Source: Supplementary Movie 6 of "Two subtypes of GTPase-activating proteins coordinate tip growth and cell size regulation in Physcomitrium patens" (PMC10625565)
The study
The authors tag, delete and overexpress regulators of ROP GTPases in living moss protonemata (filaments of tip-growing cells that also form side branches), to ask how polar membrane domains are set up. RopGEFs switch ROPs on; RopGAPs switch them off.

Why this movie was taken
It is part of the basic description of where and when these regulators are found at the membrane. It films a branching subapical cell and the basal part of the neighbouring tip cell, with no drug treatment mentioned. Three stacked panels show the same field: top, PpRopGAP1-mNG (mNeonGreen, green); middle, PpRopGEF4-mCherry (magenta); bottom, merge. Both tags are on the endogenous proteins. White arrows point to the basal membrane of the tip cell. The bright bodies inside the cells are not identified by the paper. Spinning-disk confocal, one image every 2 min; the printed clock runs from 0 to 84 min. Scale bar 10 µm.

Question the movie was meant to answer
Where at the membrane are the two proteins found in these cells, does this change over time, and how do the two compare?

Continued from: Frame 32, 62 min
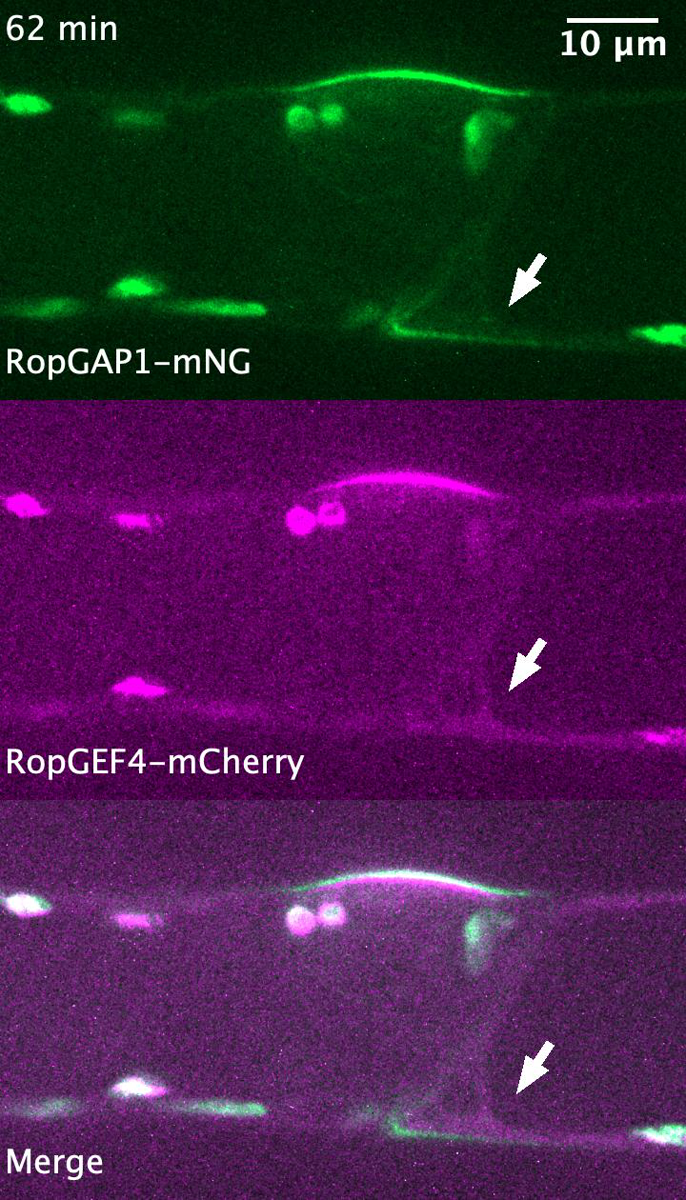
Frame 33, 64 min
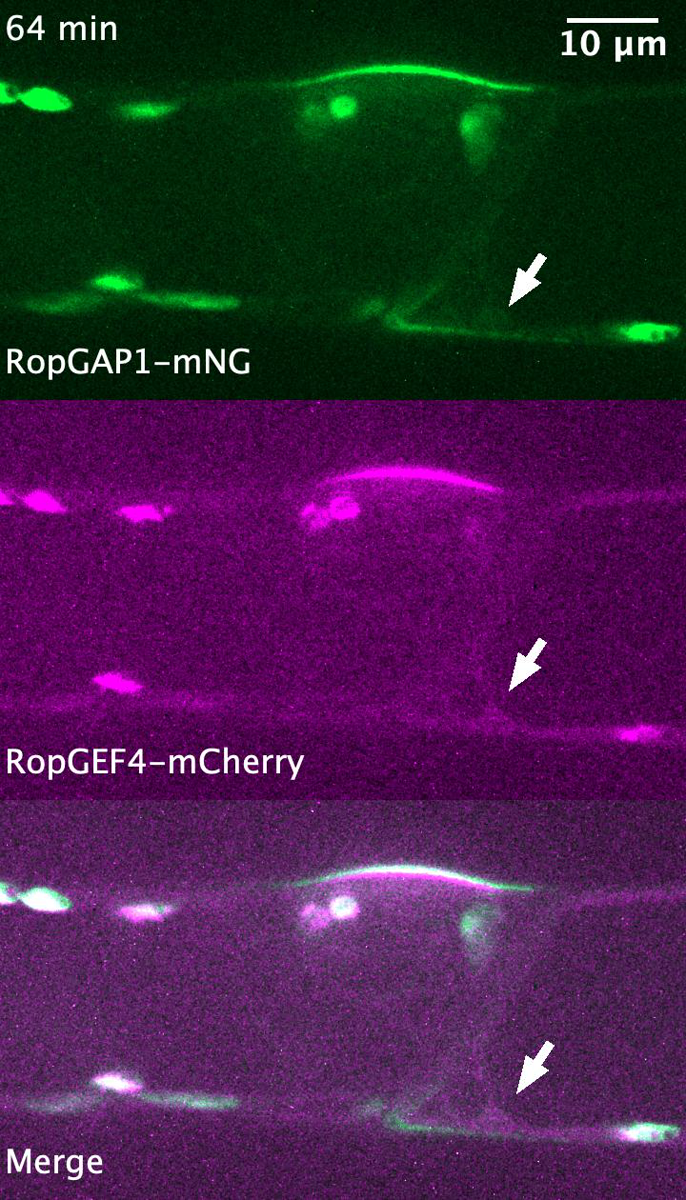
The tip cell keeps losing RopGAP1 from its base. RopGEF4 does not return to the corner, and RopGAP1, though still lining the corner and side membrane toward the arrow, is down by another tenth and now holds little more than half its peak signal. RopGAP1 therefore trails RopGEF4 by several minutes rather than settling into a stable state of its own. It probably has a slower release or another anchor, such as membrane lipids or residual ROP; neither is tested here.

The subapical cell keeps its RopGEF4 cap, wider RopGAP1 flanks and bulge, so loss of the neighbouring domain has not visibly disturbed it.

Organelles move in both cells. In the subapical cell, one along the wall opposite the branch travels about 2 µm away from the cross wall, while those on the branch side shift about 1 µm toward it, partly with the filament. In the tip cell, a body beyond the arrow travels about 3 µm toward the cross wall. These movements are probably cytoskeletal transport. The larger paired body dims and turns patchy, consistent with leaving focus. The branch cap is not carried along with any of them.

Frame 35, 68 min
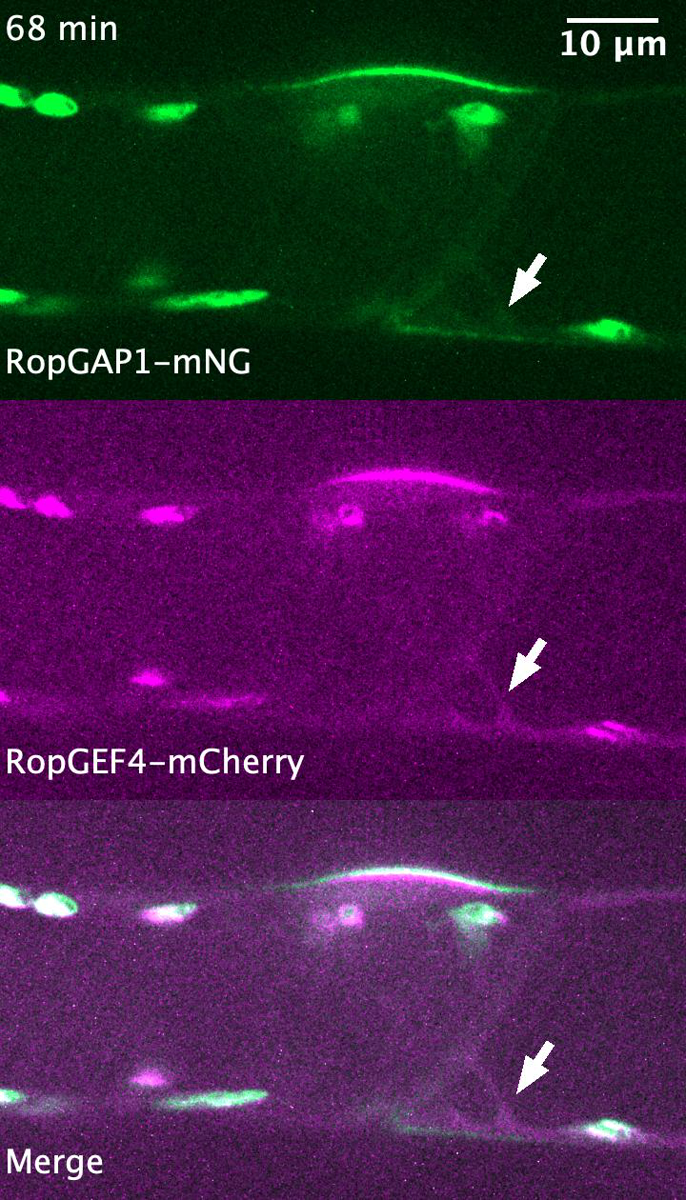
The tip cell continues to shed basal RopGAP1, roughly 10 min behind RopGEF4. The line drops further at 66 min and by 68 holds little more than a third of its peak signal; the corner and its cross-wall arm have nearly faded, and a thin, weak line remains along the side membrane toward the arrow. RopGAP1 at the branch cap stays bright, so bleaching is unlikely, although a small local focus change could add to the fading. RopGAP1 may stay until residual active ROP or another membrane anchor runs down, neither of which is imaged here.

RopGEF4-channel signal near the arrow now forms fine strands around a dark, rounded pocket, supporting the earlier reading of cytoplasm around a vacuole rather than a returning membrane pool.

The subapical cell keeps its RopGEF4 cap, wider RopGAP1 flanks and bulge, so this second loss is also local.

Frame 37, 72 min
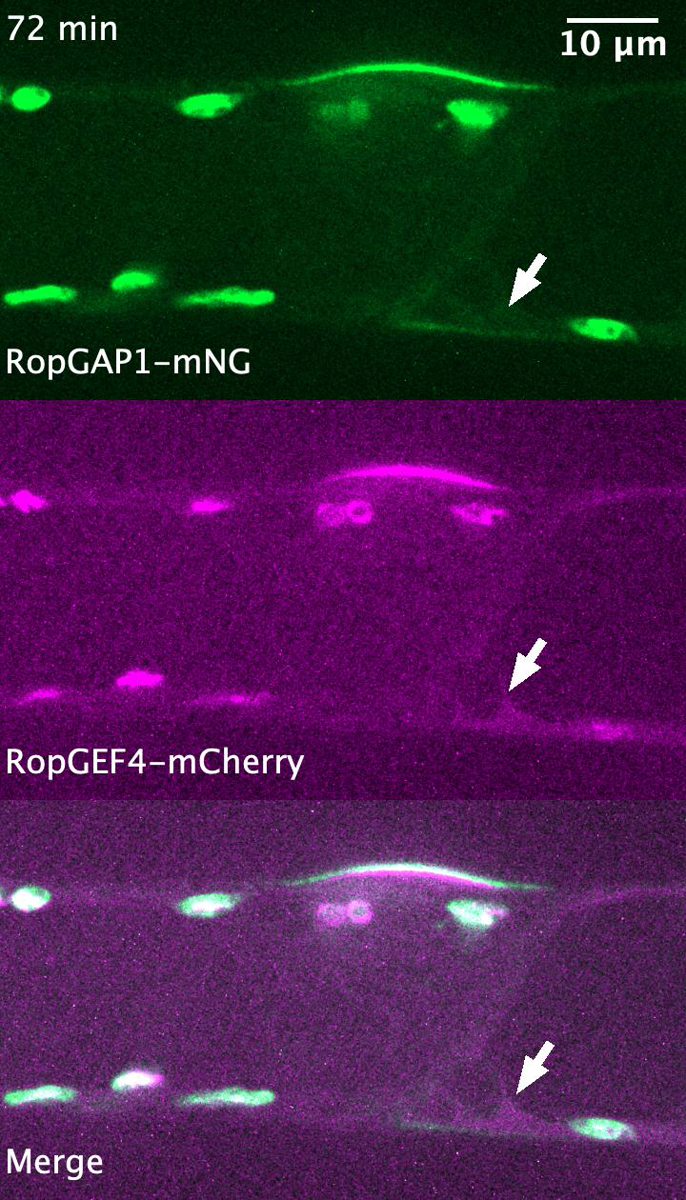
The tip cell continues to lose basal RopGAP1, more gradually than RopGEF4 went. The remaining line along the side membrane is weaker by 70 min, most clearly toward the corner, and then changes little to 72, while a faint trace persists nearer the arrow. RopGAP1 at the branch cap stays bright, so this still reads as local loss. A slow decay with no RopGEF4 returning fits membrane-bound GAP dissociating without being replaced, probably as active ROP or another anchor runs down; the movie cannot tell which.

The RopGEF4-channel strands near the arrow rearrange and the dark pocket loses its clear outline, as expected of mobile cytoplasm around a vacuole.

The subapical cell keeps its GEF-rich cap and wider GAP flanks, and its bulge does not grow beyond a slight shift of the whole filament. Along that same wall, one organelle moves about 4 µm toward the cross wall while its neighbour moves 2–3 µm away, so they travel independently, not in one bulk stream.

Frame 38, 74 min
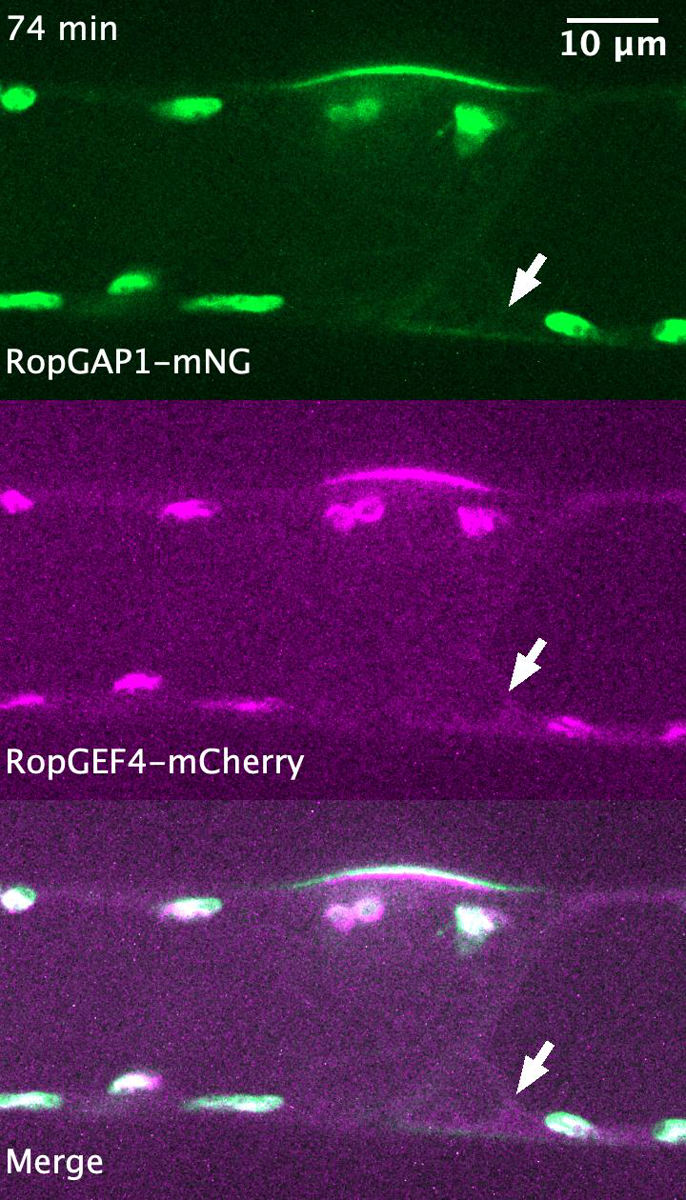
The tip cell is still running down its basal RopGAP1, with no sign of a new polar domain. The remaining line along the side membrane is fainter again at 74 min, mostly near the corner, and only a thin trace reaches toward the arrow. RopGEF4 has not re-formed a peak at the corner. The step over these 2 min is small, but it continues the decline under way since about 60 min, as expected if RopGAP1 leaves the membrane without being replaced. The RopGEF4-channel strand by the arrow also softens, as shifting cytoplasm would.

The clearest change is organelle traffic inside the tip cell: the body beyond the arrow moves about 3–4 µm toward the cross wall, and another enters view behind it. This is probably cytoskeletal transport, and neither body brings regulator signal to the membrane.

The subapical cell keeps its RopGEF4 cap and wider RopGAP1 flanks without further bulging, while the bodies beneath shift and change shape independently of it.

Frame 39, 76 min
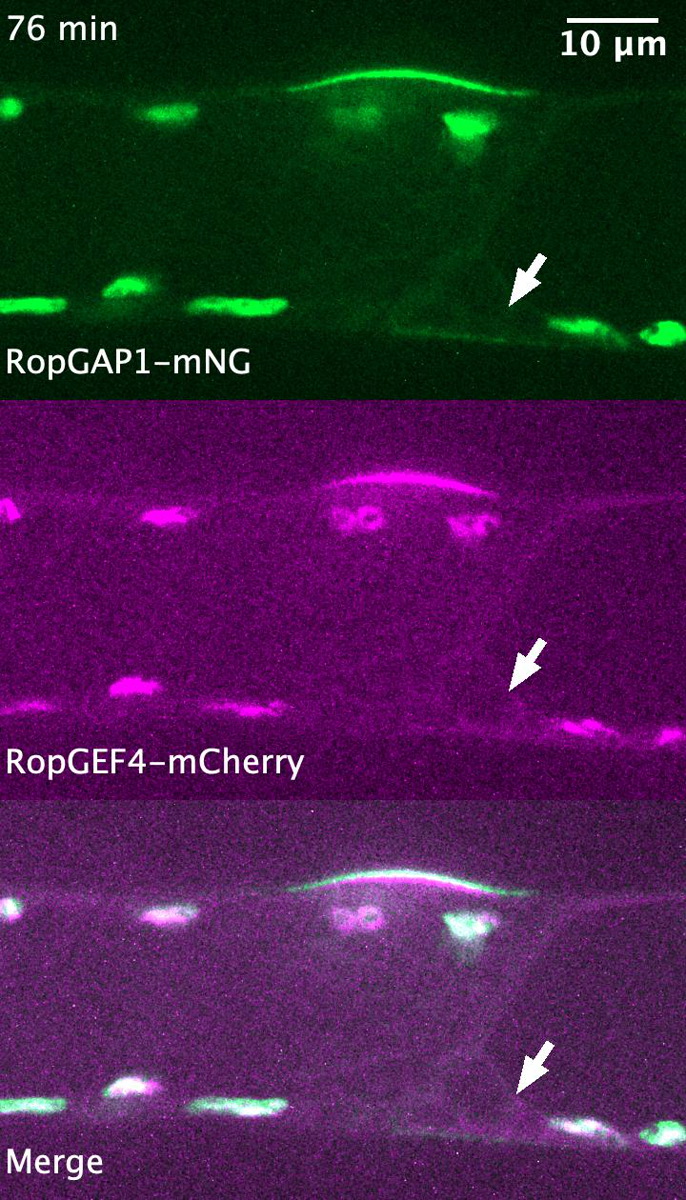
The tip cell's base is almost back to an unpolarised state, and the loss of RopGAP1 has slowed. A thin RopGAP1 trace persists along the side membrane toward the arrow, hardly different from 74 min, and RopGEF4 has not returned to the corner. The cross wall looks slightly clearer in both channels, so a small focus shift could hide a further small loss. The remnant may be a slowly exchanging RopGAP1 fraction, or simply its ordinary low level at the membrane; the movie cannot yet separate these.

The subapical cell keeps its RopGEF4 cap inside wider RopGAP1 flanks, without further bulging.

Beneath that wall, one organelle moves about 2 µm away from the cross wall while those along the opposite side barely move, so transport remains individual. The paired bodies fade in the RopGAP1 channel but stay ring-like in RopGEF4's, again probably through focus or orientation. The bodies' size and position along the cell edge would suit chloroplasts, but that is a guess.

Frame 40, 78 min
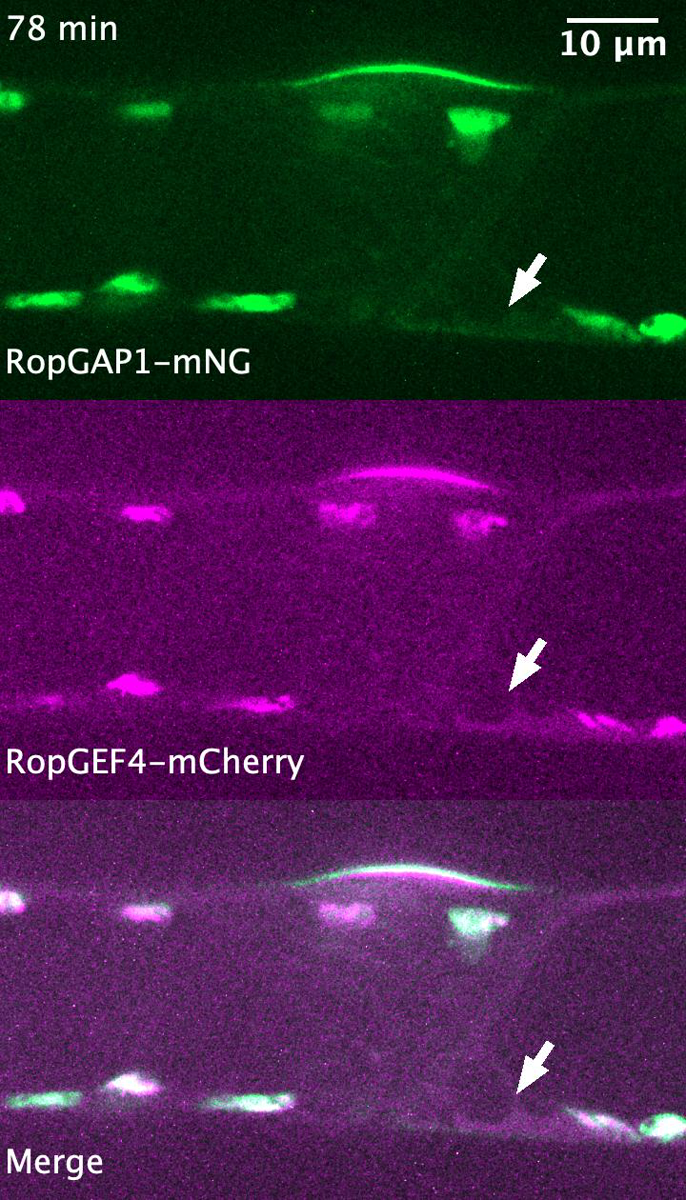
The tip cell's last basal RopGAP1 is still fading, so the slowing I noted at 76 min was probably brief. The thin line along the side membrane is dimmer and more diffuse at 78 min, with only a weak trace below the arrow. This argues against a fixed, slowly exchanging remnant, though the softer edge means a small focus change could contribute. RopGAP1 at the branch site stays sharp.

RopGEF4 has not returned to the corner. Its channel shows a faint band curving around a dark pocket near the arrow, again more like cytoplasm pressed between vacuole and side wall than a new membrane domain.

The subapical cell keeps its RopGEF4 cap inside wider RopGAP1 flanks, without further bulging. Organelles along the branch side move about 1–2 µm away from the cross wall while those along the opposite side move 1–2 µm toward it, so traffic continues beneath a stationary polar domain.

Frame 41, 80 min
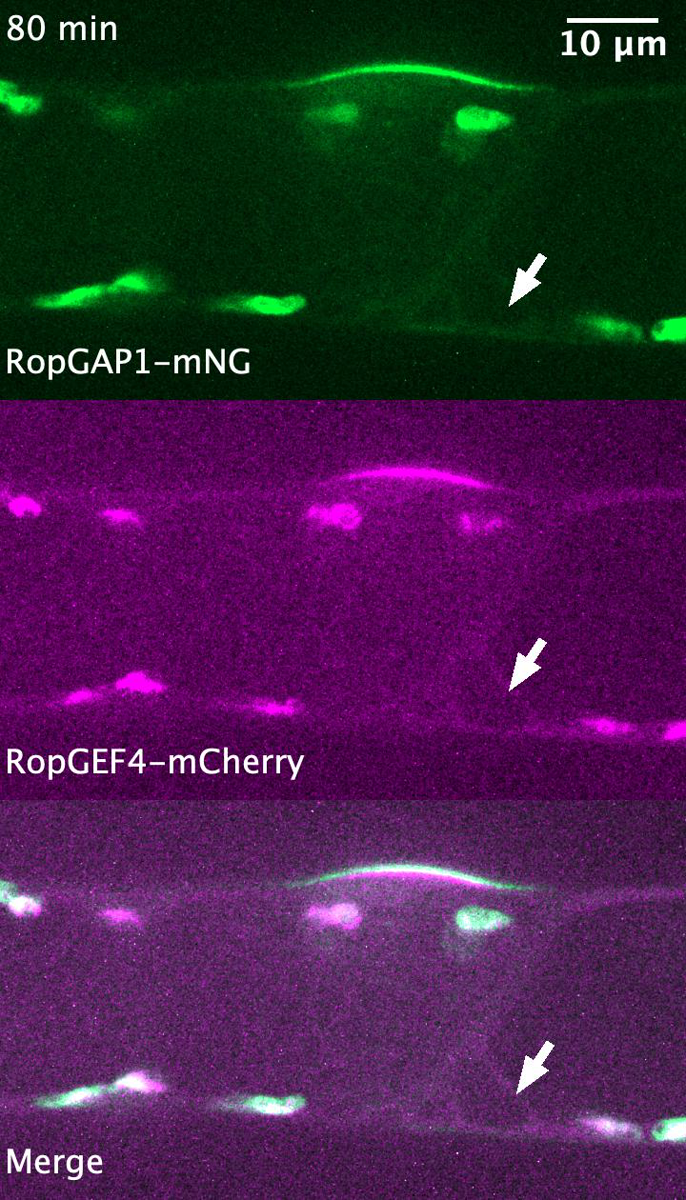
The tip cell's base stays close to unpolarised, with no clear further loss of RopGAP1 over these 2 min. A thin RopGAP1 trace still runs along the side membrane below the arrow, about as bright as at 78 min and slightly crisper, so part of the softening I took for fading was probably focus. Whether this is a slow tail of loss or RopGAP1's ordinary low membrane level remains open. RopGEF4 has not returned to the corner, and its channel's band around the dark pocket becomes less distinct, as shifting cytoplasm would.

The subapical cell keeps its RopGEF4 cap and wider RopGAP1 flanks, without further bulging.

Its organelles keep moving individually: along the branch-side wall, one moves about 3 µm away from the cross wall while another moves 1–2 µm toward it, and along the opposite wall one closes about 3 µm on a nearly still neighbour. The first nearly vanishes from the RopGAP1 channel while staying visible in RopGEF4's, again more like changing focus or orientation than regulator exchange.

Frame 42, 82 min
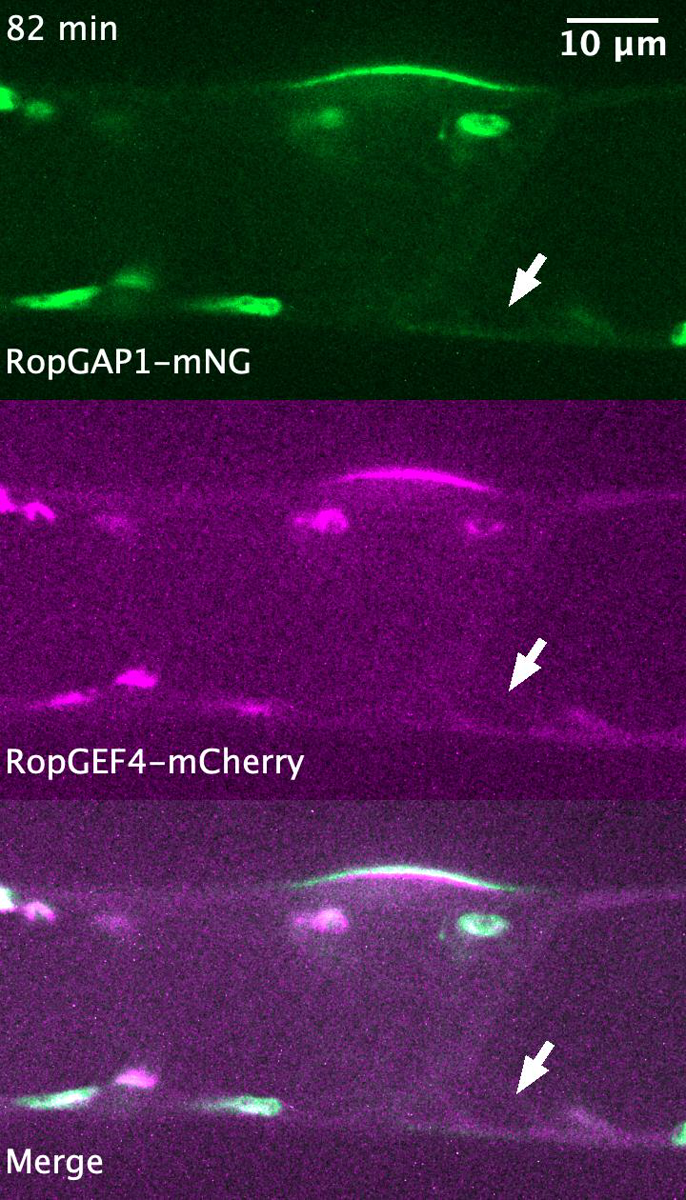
The tip cell's base remains near its unpolarised state, with RopGAP1 now effectively level. Its thin trace along the side membrane below the arrow is about as bright at 82 min as at 78–80, and RopGEF4 has not returned to the corner. A third similar frame leans toward an ordinary low membrane level, or a very slow tail, over continuing loss.

Beyond the arrow, one tip-cell organelle leaves view, by moving off or out of focus, and a faint wedge remains against the side wall in both channels. It is diffuse and extends inward, so it is probably cytoplasm rather than a new regulator domain.

The subapical cell keeps its RopGEF4 cap, wider RopGAP1 flanks and bulge. Along its opposite wall, two organelles slide 2–3 µm away from the cross wall past a nearly still third, which dims mainly in the RopGAP1 channel. Transport is therefore still individual, and the polar domain above does not follow it.

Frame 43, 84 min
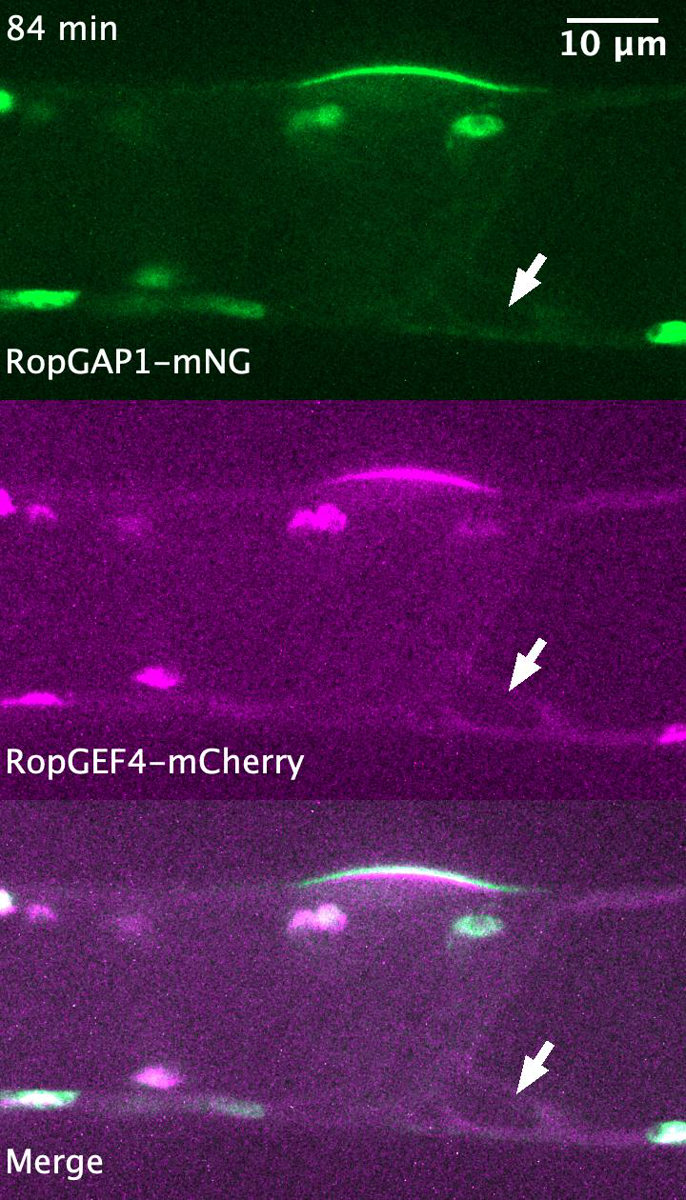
The tip cell ends the movie with its basal domain dismantled. RopGEF4 has no peak at the corner, and RopGAP1's thin trace below the arrow is back to about its level in the first minutes, which supports reading it as an ordinary low membrane level rather than a remnant of the domain. RopGEF4-channel strands again curve around a dark pocket beside the arrow, more like cytoplasm around a vacuole than renewed recruitment.

The subapical cell still holds its RopGEF4 cap inside wider RopGAP1 flanks, and its bulge has grown by no more than about 0.3 µm in 84 min. The same two regulators thus form a lasting domain in one cell and a transient one in its neighbour, where RopGEF4 led both assembly and loss and RopGAP1 peaked as RopGEF4 collapsed. Local control is likely, but its cause and ROP activity are not shown.

Organelles along the opposite wall move about 2 µm in both directions; one dims in both channels, probably leaving focus.

